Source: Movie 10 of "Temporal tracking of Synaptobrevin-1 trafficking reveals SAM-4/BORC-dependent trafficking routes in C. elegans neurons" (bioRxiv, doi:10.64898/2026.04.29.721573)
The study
The authors follow newly made Synaptobrevin-1 (SNB-1), a synaptic vesicle protein, in touch receptor neurons of living worms. In the RUSH system, a streptavidin-KDEL hook holds SNB-1::SBP::eGFP in the endoplasmic reticulum until worms are fed biotin, which frees it. They ask which routes it takes and which proteins it travels with.

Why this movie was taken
It films the major neurite of a PLM neuron in a wild-type L4 larva, anaesthetised with tetramisole, 20 min after biotin feeding. Green is SNB-1::SBP::eGFP; magenta is SNG-1::mScarlet (Synaptogyrin, another synaptic vesicle membrane protein); overlap looks white. It is a single merged panel from a spinning-disk microscope, the two colours taken one after the other. Stated rates are 3.2 frames per second for imaging and 10 for playback; about half of the file's 560 frames are repeats, so the filmed duration is uncertain. No clock is printed. Scale bar 5 µm. No structures are labelled in the frames.

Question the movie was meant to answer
How do the two proteins behave in the neurite at this time after release, and do they travel together or separately?

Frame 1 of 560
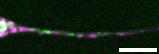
The PLM touch receptor neuron makes its synaptic vesicle proteins in the cell body and ships them along one long, thin neurite to distant synapses. SNB-1, the vesicle SNARE, enters the ER membrane and normally passes through the Golgi before membrane carriers take it outward; in these neurons the kinesin-3 UNC-104 is the main known motor for synaptic vesicle precursors along microtubules. Here the hook held SNB-1 in the ER until biotin freed it, so its signal reports a timed cohort, whereas SNG-1 was never hooked and marks carriers of all ages. The movie tests whether the two share carriers.

Twenty minutes after biotin, the bright mass at one end, probably the cell body, still holds much SNB-1: its core is rich in SNB-1 overlapping SNG-1, perhaps ER and Golgi, and SNG-1-rich lumps surround it. Some SNB-1 is already in the neurite, in SNB-1-dominated spots roughly 4 and 7 µm out. SNG-1-dominated patches lie between and beyond them, so the cargo looks unevenly divided rather than uniformly shared. A few spots look pale, but in this compressed merge a bright SNB-1 spot can look pale without any SNG-1, so paleness alone does not show sharing. One frame cannot show which spots move, and because the channels were taken in turn, a fast carrier holding both proteins could also appear split.

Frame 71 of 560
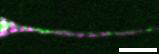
The neurite carries newly released SNB-1 in two states, parked and moving. The SNB-1 spot about 7 µm out sits still for about 40 frames, then smears within a frame or two and is gone, leaving only dim signal on either side. In the same moment a fainter SNB-1 spot that had been parked near 11 µm sets off. It runs outward to about 16 µm in ten frames, near 1.6 µm/s at the stated frame rate, then slows abruptly and creeps to about 17 µm. That speed suits a kinesin such as UNC-104. The carrier at 17 µm is therefore not the one that left 7 µm. The SNB-1 signal about 4 µm out changes shape yet persists, which suggests a holding site or a slower stretch.

The two SNG-1-rich patches mid-neurite stay in place as the SNB-1 carrier leaves, but the neurite also moves SNG-1: an SNG-1-rich, partly mixed piece travels inward from about 9 to 6 µm, beside the vacated 7 µm site. Inward motion in these axons is usually dynein-driven, so the proximal traffic is two-way. At the neurite base, a continuous SNG-1-rich stretch breaks into separate puncta with mixed signal between them. This could be a tubule dividing or clustered carriers spreading apart. Together these favour partly separate carriers, although SNG-1 too dim to detect could still share them.

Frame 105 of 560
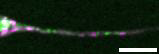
The neurite exports SNB-1 and SNG-1 on visibly different schedules. The SNB-1 spot parked near 17 µm runs on out of the imaged stretch, so that stop was brief. A second SNB-1 carrier, coming from the cell-body side, then passes through the persistent signal near 4 µm and moves without a stop through 5, 7 and 10 µm to about 12 µm, averaging near 1.3 µm/s. SNB-1 remains near 4 µm behind it, so that stretch holds slower cargo as well as through traffic.

Ahead of this carrier, an SNG-1-rich patch near 11 µm, with a small SNB-1 spot on its outer side at first, creeps outward, then speeds up and reaches about 14 µm by the end with little SNB-1 of its own. The two are about 2 µm apart in the last frames, far more than the delay between channels could produce, so they are separate carriers moving the same way at different speeds. The parked SNG-1 patch near 10 µm stays as SNB-1 goes through it, so the paleness there was passage, not shared membrane. At the neurite base, SNG-1 quickly looks continuous again, so its earlier breakup into puncta is weak evidence for a dividing tubule.

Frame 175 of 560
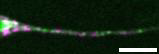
The neurite sends released SNB-1 outward in fast runs broken by slow stretches, with an occasional reversal. The carrier last seen near 12 µm runs on to about 15 µm, waits, then creeps in steps to about 16 µm. Before the end of this interval it sets off again and leaves the imaged stretch. The SNB-1 spot near 16 µm at the end is a later arrival, which came from about 11 µm. Two carriers stopping so close together suggests motors tend to stall or lose their track there, as synaptic vesicle precursors do at microtubule ends in worm motor neurons (PMC7873188), though two stops are weak evidence.

Closer in, a bright SNB-1 spot moves from about 2 to 5 µm, then turns and comes back to about 2 µm, so that flare was a carrier changing direction, probably a switch between kinesin and dynein, rather than simple supply. SNG-1-rich patches near 10 and 14 µm hardly move while SNB-1 passes them, so whiteness there is mostly SNB-1 crossing parked SNG-1. A smaller SNG-1-rich patch near 6 µm does creep outward, so not all SNG-1 is parked. The 4 µm 'compartment' fades and shifts, so it looks more like a busy stretch of traffic than one fixed holding site.

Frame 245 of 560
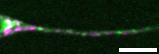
The neurite keeps moving released SNB-1 past SNG-1 that mostly stays put. The SNB-1 carrier near 16 µm creeps less than 1 µm, dims and elongates, then leaves outward past 18 µm. A second follows it from about 13 µm. A third gives the clearest case: it waits near 7 µm, then runs through 9 and 11 µm to about 14 µm. It turns the SNG-1-rich patch near 10 µm pale only as it goes through, and that patch is still SNG-1-rich once the carrier is beyond it. The whiteness was therefore two membranes crossing, not SNG-1 leaving with SNB-1. The patches near 10 and 14 µm probably include stalled or slow carriers.

At the neurite base, the SNG-1-rich stretch lengthens outward while a faint SNB-1-rich strand appears alongside it, ending at an SNB-1-bright spot near 3 µm. This suggests the proteins can occupy neighbouring but separate membranes as they enter the neurite, although a small channel offset could exaggerate the split. Some sharing remains plausible in carriers too dim or too crowded to judge.

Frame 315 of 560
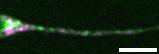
The neurite keeps receiving released SNB-1, some running straight through and some stopping about 9 µm from the cell body. One carrier travels from about 4 µm through 7 and 11 µm to nearly 16 µm without a lasting stop, while another leaves 7 µm and reaches the small persistent spot near 9 µm, which brightens, briefly stretches outward and compacts again. An SNG-1-rich patch has been parked close to this place, so arriving SNB-1 carriers probably pause or cluster beside parked membrane; crowding cannot be told from shared membrane there. Farther out, a carrier rests near 15 µm for about 20 frames and SNB-1 then appears near 16 to 17 µm. The SNG-1-rich patches near 10 and 14 µm shift only about half a micrometre, part of it drift of the whole cell. SNB-1 therefore still turns over faster than the SNG-1 in those patches.

At the neurite base, the long SNG-1-rich stretch becomes paler, mixed and patchy, so the side-by-side strands are not constant and are weak evidence for lasting separate routes. An SNB-1-rich lobe replaces mixed signal where the cell body narrows, perhaps cargo gathering for export, while the large SNG-1-rich lump behind it stays put.

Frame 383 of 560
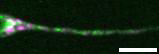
The neurite sends several more SNB-1 carriers outward past SNG-1-rich patches that are dimmer but still there. One carrier runs from about 11 µm through 13 and 15 µm and out past 18 µm, near 1.7 µm/s. Two others advance from about 5 µm; one of them reaches the 9 µm site, which brightens and later ends more compact, supporting a recurrent stopping place. SNB-1 persists near 3 and 5 µm, consistent with continued supply.

The SNG-1 patches near 9, 10 and 14 µm look pale in the merge, yet SNG-1 still peaks at those places. They are dimmer partly because SNG-1 signal is falling throughout the neurite and cell body, as bleaching would do, and because SNB-1 has accumulated around them. The patch near 14 µm also steps about half a micrometre inward and back out, so it is tethered or stalled rather than rigidly fixed. The contrast between mobile SNB-1 and slow SNG-1 therefore still holds.

Where the cell body narrows, SNG-1-rich material alternates between a stretch along the neurite base and a compact lump; the neighbouring SNB-1-rich lobe shrinks and becomes mixed. Export could explain that, but rearrangement or focus could too.

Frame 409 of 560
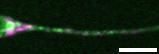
The neurite keeps passing SNB-1 outward in brief runs, with cargo pausing at recurrent places. One carrier can be followed from about 11 µm through 14 and 16 µm to beyond 18 µm, near 1.6 µm/s, so those successive spots were a single departure. The 9 µm site brightens, receives a streak from its cell-body side, then gives way to a chain of spots spreading to about 11 µm, from which another carrier starts outward at the end. Waiting carriers probably moved off, while the SNG-1 peak at 9 µm stays, so parked SNG-1 does not leave with them. SNB-1 near 3 and 6 µm comes and goes in shape but persists overall, suggesting slow stretches fed by steady supply. A small SNG-1-rich patch near 7 µm appears beside SNB-1 signal, so some cargo still looks separate.

At the neurite base, SNG-1-rich material extends outward again to a mixed tip, while an SNB-1-rich lobe stays alongside. The side-by-side arrangement recurs here, probably as neighbouring membranes.

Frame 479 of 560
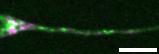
The neurite moves SNB-1 in both directions here, then passes a loose queue of it outward. Early on, an SNB-1 spot runs inward from about 16 to 11.5 µm in roughly six frames, faster than most outward runs, and parks there. Inward travel fits dynein, and the stop shows that cargo reaching the outer neurite can come back. Later SNB-1 waits between about 9 and 11 µm. A carrier arriving from about 6 µm joins it near 10 µm; directly afterwards a bright spot leaves 10 µm and becomes the elongated, SNB-1-dominated cluster near 12 µm. The cluster is therefore waiting and newly arrived cargo moving on together or in close succession. The 9 µm site looks like the inner edge of a broader slow zone, not a single point. Nearer in, SNB-1 persists near 3 and 6 µm, consistent with slow stretches continually resupplied.

The dim SNG-1-rich patch near 15 µm, the one long parked there, remains, and SNG-1 recurs near 7 µm, so neither leaves with the SNB-1 cluster.

At the neurite base, the SNG-1-rich stretch loses its inner connection to the bright cell-body mass and ends paler, while the lump behind remains. Partial export, rearrangement or a focus change could explain this.

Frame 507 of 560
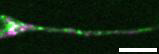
The neurite disperses its outer SNB-1 cluster, then brings one carrier rapidly back toward the cell body. The cluster near 12 µm separates into spots that step outward through 13 and 14 µm, ending as an elongated stretch at about 16 to 17 µm. This fits individual carriers restarting rather than one compartment advancing. In the last frames a bright SNB-1 spot runs the other way, from about 15 µm to 8 µm in seven frames, around 3 µm/s at the stated rate. It crosses the slow zone without stopping, so the bright spot at 8 µm is returning cargo, not a new arrival from the cell body. Its direction and speed suit dynein. It could be a carrier that switched motors or recycled membrane; the movie does not tell which. Nearer in, the 6 µm spot brightens and SNB-1 near 3 µm dims and recovers, consistent with resupply.

A small SNG-1-rich patch stays near 15 µm as SNB-1 moves past in both directions, and SNG-1-rich signal re-emerges near 9 µm once SNB-1 has cleared it. Incoming SNB-1 therefore masks SNG-1, on top of a general SNG-1 fading that bleaching could cause. In the cell body, both SNG-1-rich lumps persist, so neither was wholesale exported.

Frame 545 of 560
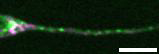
The neurite carries SNB-1 both ways at first, then outward in a start-stop pattern. The inward-running spot continues from about 8 to 4.6 µm, where a paler spot then stays, and a second SNB-1 spot leaves the inner end of the outer stretch and comes back from about 16 to 14 µm, where it parks before creeping toward 15 µm. The rest of that stretch compacts and creeps to about 17.5 µm. Then outward runs resume. The 6.5 µm spot creeps to about 7 µm, speeds up through 8, 9 and 10.5 µm, and ends near 13 µm as one continuous carrier. Another SNB-1 carrier emerges from the neurite base, passes the persistent signal near 3 µm and reaches about 6 µm. Smooth acceleration after a slow creep fits motors overcoming a stall.

The creeping spot looked pale near 7 µm but SNB-1-dominated near 8 µm, while SNG-1-rich signal remains behind at 7 µm, so SNB-1 passed SNG-1 rather than carrying it. Pale moments later in its run are weak evidence for sharing, since bright SNB-1 alone can look pale here. The SNG-1-rich lumps in the cell body only fluctuate.

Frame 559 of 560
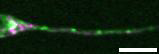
The neurite ends the movie still sending SNB-1 outward in short runs, with one carrier turning back. The carrier near 13.5 µm runs outward through about 14 and 15 µm to 16.5 µm, then appears to reverse: SNB-1 is next near 16 µm, then 14 µm within two frames, and drifts outward again to 14.5 µm. A single carrier switching direction is the simplest reading, though a swap between two cannot be excluded. Closer in, SNB-1 moves from about 6 to 7.5 µm and stops, consistent with motors stalling in the slow zone, and SNB-1 near 3 µm stretches outward yet persists.

As the two carriers advance, faint SNG-1-rich signal lies ahead of each, near 7 and 15 µm, where SNG-1 had already been parked. SNG-1 near 15 µm remains after SNB-1 passes, favouring a slower, separate SNG-1 pool there; a faint shared component cannot be excluded.

The cell body keeps its SNG-1-rich lumps and much SNB-1, so export is incomplete. Overall, the brightest SNB-1 runs look largely separate from SNG-1, and sharing is unproven.

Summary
The PLM neuron makes synaptic vesicle proteins in its cell body and exports them along one neurite, mainly with UNC-104/kinesin-3. Biotin freed SNB-1 from the ER 20 minutes earlier, so SNB-1 reports a timed cohort, while SNG-1 was never held. All 560 frames appear distinct, so the film covers about 175 s at the stated rate.

At the start, SNB-1-dominated and SNG-1-dominated spots already alternate along the neurite. By frame 71 (about 22 s) one SNB-1 carrier has run from 11 to 16 µm and slowed, while SNG-1-rich material has moved inward from 9 to 6 µm. By frame 105 (33 s) an SNG-1-rich spot is moving out to 14 µm about 2 µm ahead of a faster SNB-1 carrier. SNB-1 runs keep passing parked SNG-1 patches near 10 and 14 µm through frame 383 (120 s). SNB-1 also returns inward, from 16 to 11.5 µm before frame 479 (150 s) and from 15 to 8 µm just before frame 507 (158 s). Much SNB-1 remains in the cell body at the end, so export is unfinished.

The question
The movie answers partly. Released SNB-1 travels in start-stop runs, mostly outward; most traced outward runs average about 1.1 to 1.7 µm/s. Several move inward. Much SNG-1 is parked or slow, but some moves both ways. The two often travel separately: SNB-1 carriers cross parked SNG-1 patches and leave them behind (frames 228–245), and an SNG-1-rich carrier moves with little SNB-1 (frames 94–105).

Sharing is unproven. Moving SNB-1 spots look pale, but they show similar colour spill in the companion movie with no second label, so paleness here is not evidence. Little SNG-1 is detected with the brightest runs, though dim SNG-1 could be missed. The proportion travelling together cannot be judged. In the same neurons, other work finds that vesicle protein carriers are heterogeneous (PMC11081264).

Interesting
1. SNB-1 repeatedly slows or stops near 9–11 and 15–17 µm. The first zone coincides with parked SNG-1. Motors may stall at parked cargo or at microtubule ends, where vesicle precursors pause in worm motor neurons (PMC7873188). Moderate confidence in recurrence, low in cause; anaesthesia could affect traffic. Test: kymographs over many worms with a microtubule-end marker.

2. SNG-1-rich lumps persist in the cell body, and SNG-1-rich patches sit in the proximal neurite, with little SNB-1. They could be SV-lysosomes: these contain SNG-1, stay near the PLM cell body and move mostly inward (PMC11081264). Confident they persist; identity is a guess. Test: SNG-1 with the lysosomal marker CTNS-1 and with released SNB-1.

3. The SNG-1 patches keep their places relative to the cell but lose roughly half their brightness, and SNG-1 dims in the cell body too, while neurite SNB-1 does not. Bleaching of mScarlet is likely, though slow dispersal could add to it. Moderate confidence. Test: bleaching controls and simultaneous two-colour imaging.

